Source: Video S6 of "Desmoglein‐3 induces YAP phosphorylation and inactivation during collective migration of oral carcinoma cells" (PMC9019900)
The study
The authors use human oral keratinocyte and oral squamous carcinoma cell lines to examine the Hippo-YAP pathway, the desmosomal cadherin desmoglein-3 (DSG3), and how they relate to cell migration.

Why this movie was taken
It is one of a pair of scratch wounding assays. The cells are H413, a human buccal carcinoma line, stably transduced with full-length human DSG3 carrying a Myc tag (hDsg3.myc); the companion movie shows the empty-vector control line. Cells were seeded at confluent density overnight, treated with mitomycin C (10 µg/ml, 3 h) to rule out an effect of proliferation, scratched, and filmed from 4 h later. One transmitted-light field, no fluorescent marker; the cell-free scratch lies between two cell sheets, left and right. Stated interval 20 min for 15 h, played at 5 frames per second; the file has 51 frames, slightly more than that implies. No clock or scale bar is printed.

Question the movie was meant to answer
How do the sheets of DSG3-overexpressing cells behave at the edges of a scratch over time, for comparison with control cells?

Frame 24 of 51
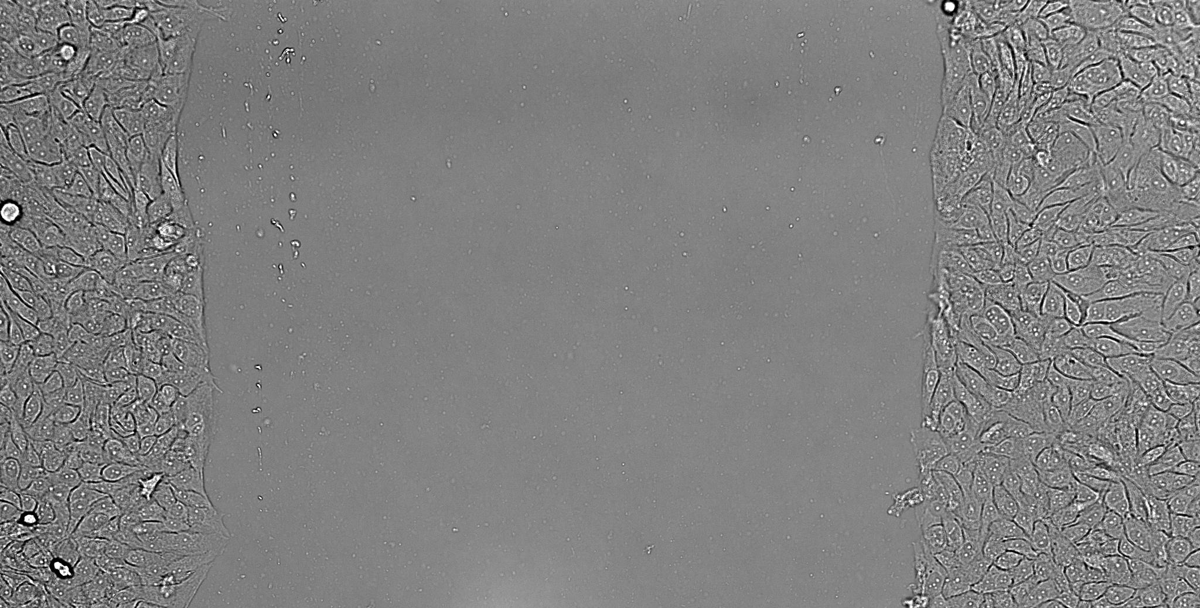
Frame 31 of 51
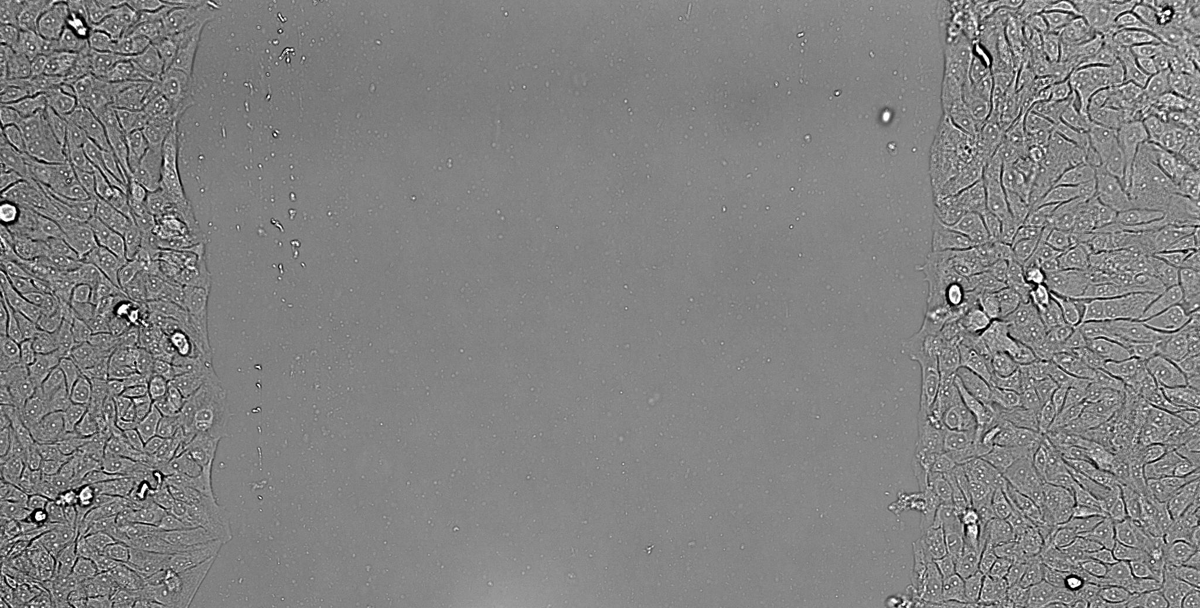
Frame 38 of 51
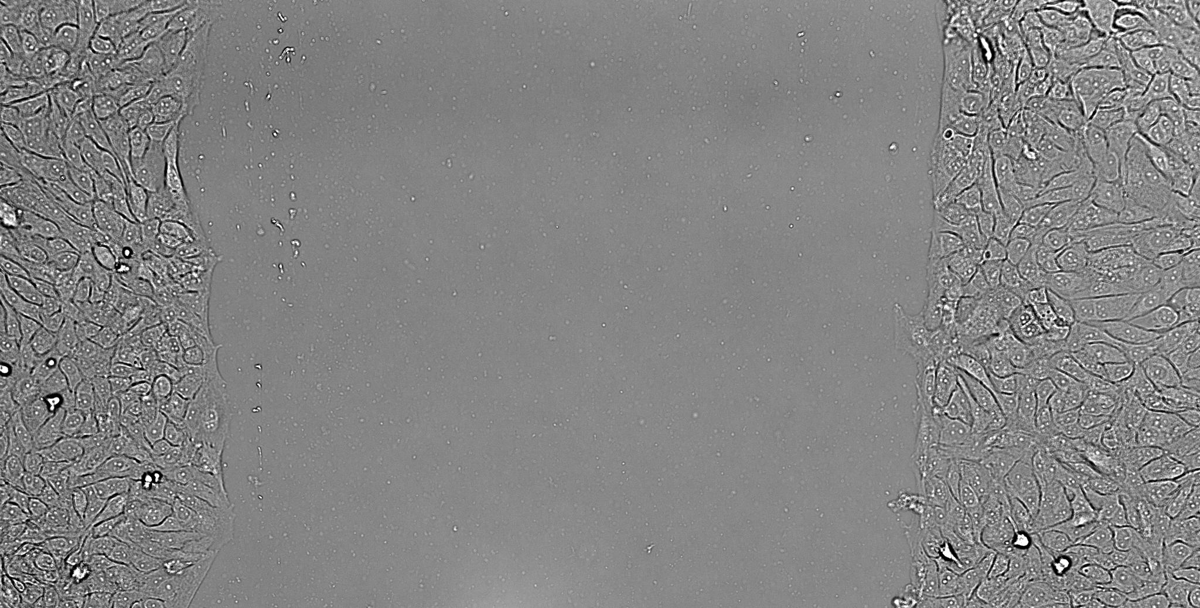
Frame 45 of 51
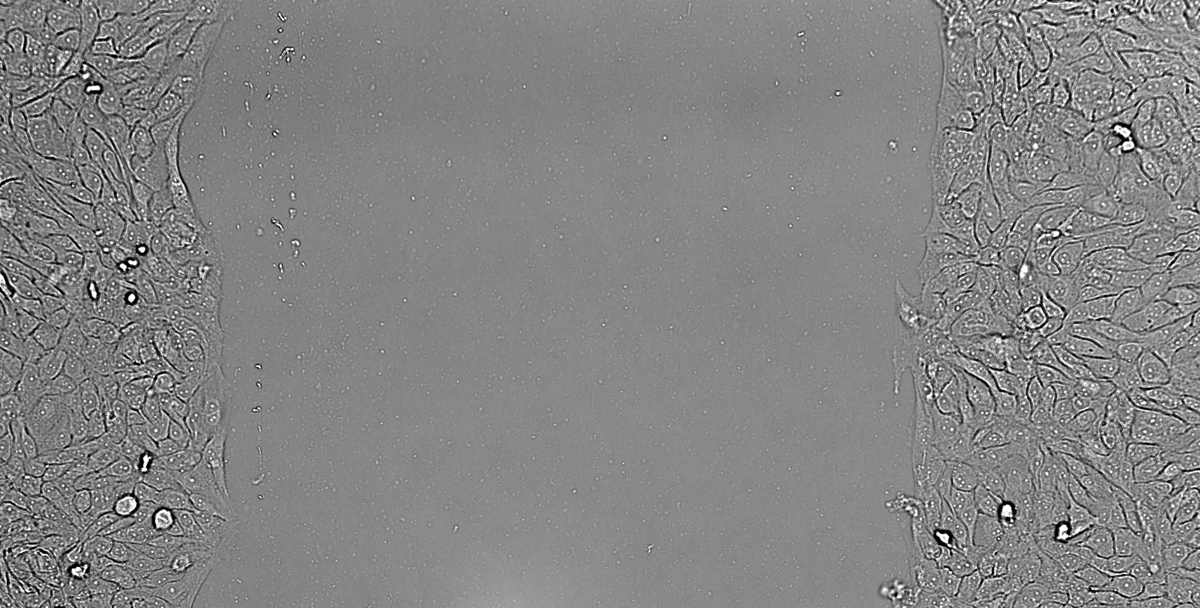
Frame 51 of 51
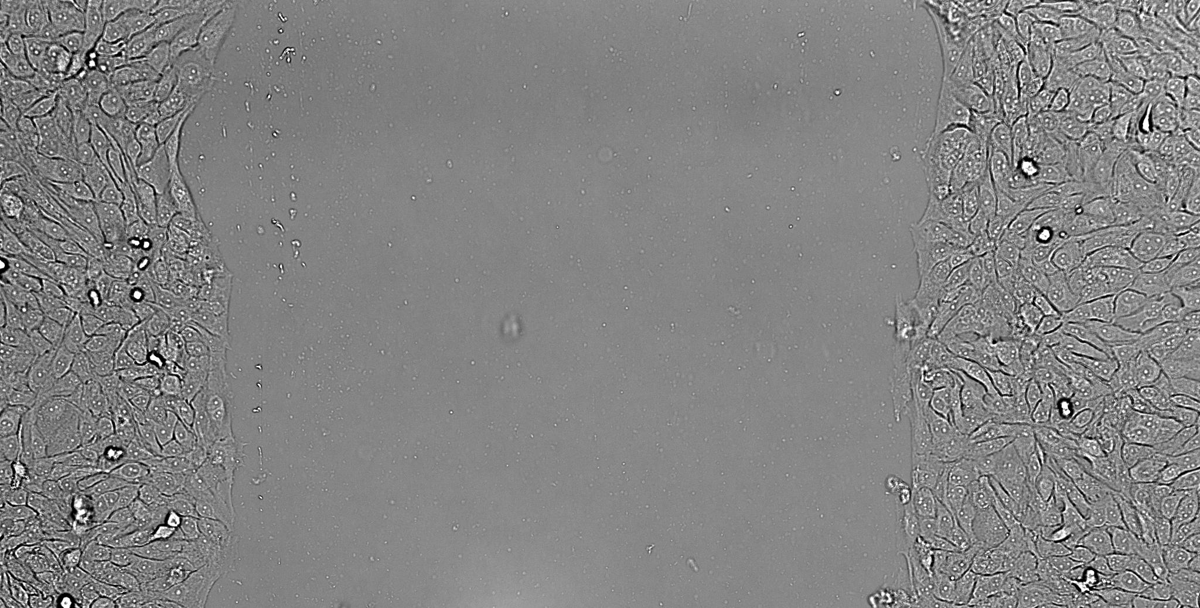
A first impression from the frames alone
The only leader-like protrusion arises beside a local cluster of rounding and contracting cells. Seen: around frames 28-31 two cells near this edge round up and two pale cells between them contract into star shapes. Spikes and an apron appear on the adjoining free edge in frames 29-33, and this becomes the leader-like site of frames 38-49. The rest of the right front barely moves. Inference: cell rounding, respreading or a brief loosening of junctions may release a margin cell from a cohesive edge, so in strongly adherent sheets protrusion would be gated by division or contraction behind the edge. The debris strand that lay at this spot through about frame 24 is an alternative local cause.

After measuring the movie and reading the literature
Protrusion beside dividing cells, link not shown
In one film of a cancer-cell sheet beside a scratch, one cell crawled out of a nearly still edge just as three cells behind it divided, but across the 13 near-edge divisions checked by eye the edge did not advance more than at shifted positions, so the link rests on a single coincidence.

The link between dividing cells and this protrusion is not supported. The decisive tests, blocking mitosis or ablating cells behind the edge, cannot be run on a film; the test that can be run, whether the edge advances more beside divisions, came out null.

What is seen. On the right edge of the scratch in DSG3-overexpressing H413 cells, one margin cell crawls out of a nearly still front. Stage drift is at most about 1.3 px from frame 4. The edge stands 12 px proud at frame 26, 3 at 27, then 18, 29 and 40 at frames 30, 32 and 35, and a marginal nucleus moves out with it.

The events behind it are three divisions, judged by shape: two cells round and split, and the "pale star cells" look like daughters of one large, apparently binucleate cell cleaved at frame 29. The "debris strand" was partly debris and, in frames 11-22, an elongated margin cell that flattened away at 22-24, just before the first spike.

The test. I sorted 21 near-edge events by eye; 13 are divisions. Over the next 8 frames the neighbouring edge advanced a median 4.0 px, against 4.6 px at shifted positions (p=0.69). Using the faster-moving part of the edge gives 9.7 against 8.9 px (p=0.31). Without the two cluster divisions it is 2.8 against 4.8 px, n=11. A cruder detector agreed in both movies.

What speaks against coincidence. Lasting growth does begin with the divisions at 28-30; the early spike was abortive and similar ones occur elsewhere. The binucleate cell's cleavage precedes the largest advance of the 13, and a division in the margin row at frame 18 was followed by a small lamella, 7 px against 1 px after masking. So dense a cluster is uncommon (2.7% of edge points). With one protrusion and 13 divisions, an occasional effect could be missed.

In the control movie, the right finger began with no rounding within 80 px. The left one had no visible division, but a bright body lay about 80 px behind it, so it is a weaker counterexample.

Cause is untested: there is no actin, tension or junction marker. A more cohesive DSG3 sheet is not supported by the dispase assay. The paper shows this experiment only as gap area at 0 and 20 h (Fig. S7A). The nearest published idea is leader selection by follower stress and unjamming. I found no report of divisions triggering leaders, and this movie does not establish it.

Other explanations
1. Divisions loosened the sheet and released the margin cell (~12%): for - coincidence at 29-33, dense cluster, advancing marginal nucleus, and the small lamella after the frame-18 division; against - no excess over 13 divisions, earlier spike, right control finger without a division. The needed tests, blocking mitosis or ablating cells behind the edge, cannot be run here.
2. Flattening of the stretched margin cell at 22-24 freed the edge (~18%): for - same place, just before the first spike; against - that spike retracted at 27, similar spikes occur elsewhere, n=1.
3. Injury- or DNA-damage-induced leader state (~3%): p53/p21-driven leaders are described and mitomycin C was used; no marker here.
4. Artefact (~2%): stable substrate marks and a continuous structure over 20 frames speak against.

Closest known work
PMC6110746 (opened by passages), nearest: cells behind the margin show raised stress and unjamming before a leader appears. Same - cells behind select a leader; differs - not division in the passages read. PMC4268690 (opened by passages): divisions drive ordered flow several cell diameters away in an endothelial monolayer; differs - no leader selection in the passages read. PMC9091983 (opened by passages): p53/p21 raised in leaders and sufficient for leader behaviour; differs - cell-intrinsic. PMC7132200 (abstract only): E-cadherin falls as Drosophila cells round for mitosis. Reffay 2014 was seen only as a reference. Left as new: nothing established; only the untested idea that divisions behind the edge trigger a leader, for which the searches found no report.

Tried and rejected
Drift as the source. First edge tracer fouled by marks and floating debris, replaced; upper-left rows still unreliable late, and rows fouled by debris or marks were masked in a check. Mixed rounding detector includes deaths and duplicates, so events were sorted by eye and retested. My earlier wording that both control fingers start without a visible rounding was too strong for the left finger and is narrowed. Events were sorted by one unblinded reader. The upper-right cluster division lies ~118 px from the edge and is outside the 110 px test. Positive control: the same measure picks up the known protrusion (27 px vs 3 px). Searches for division-triggered leaders found none.

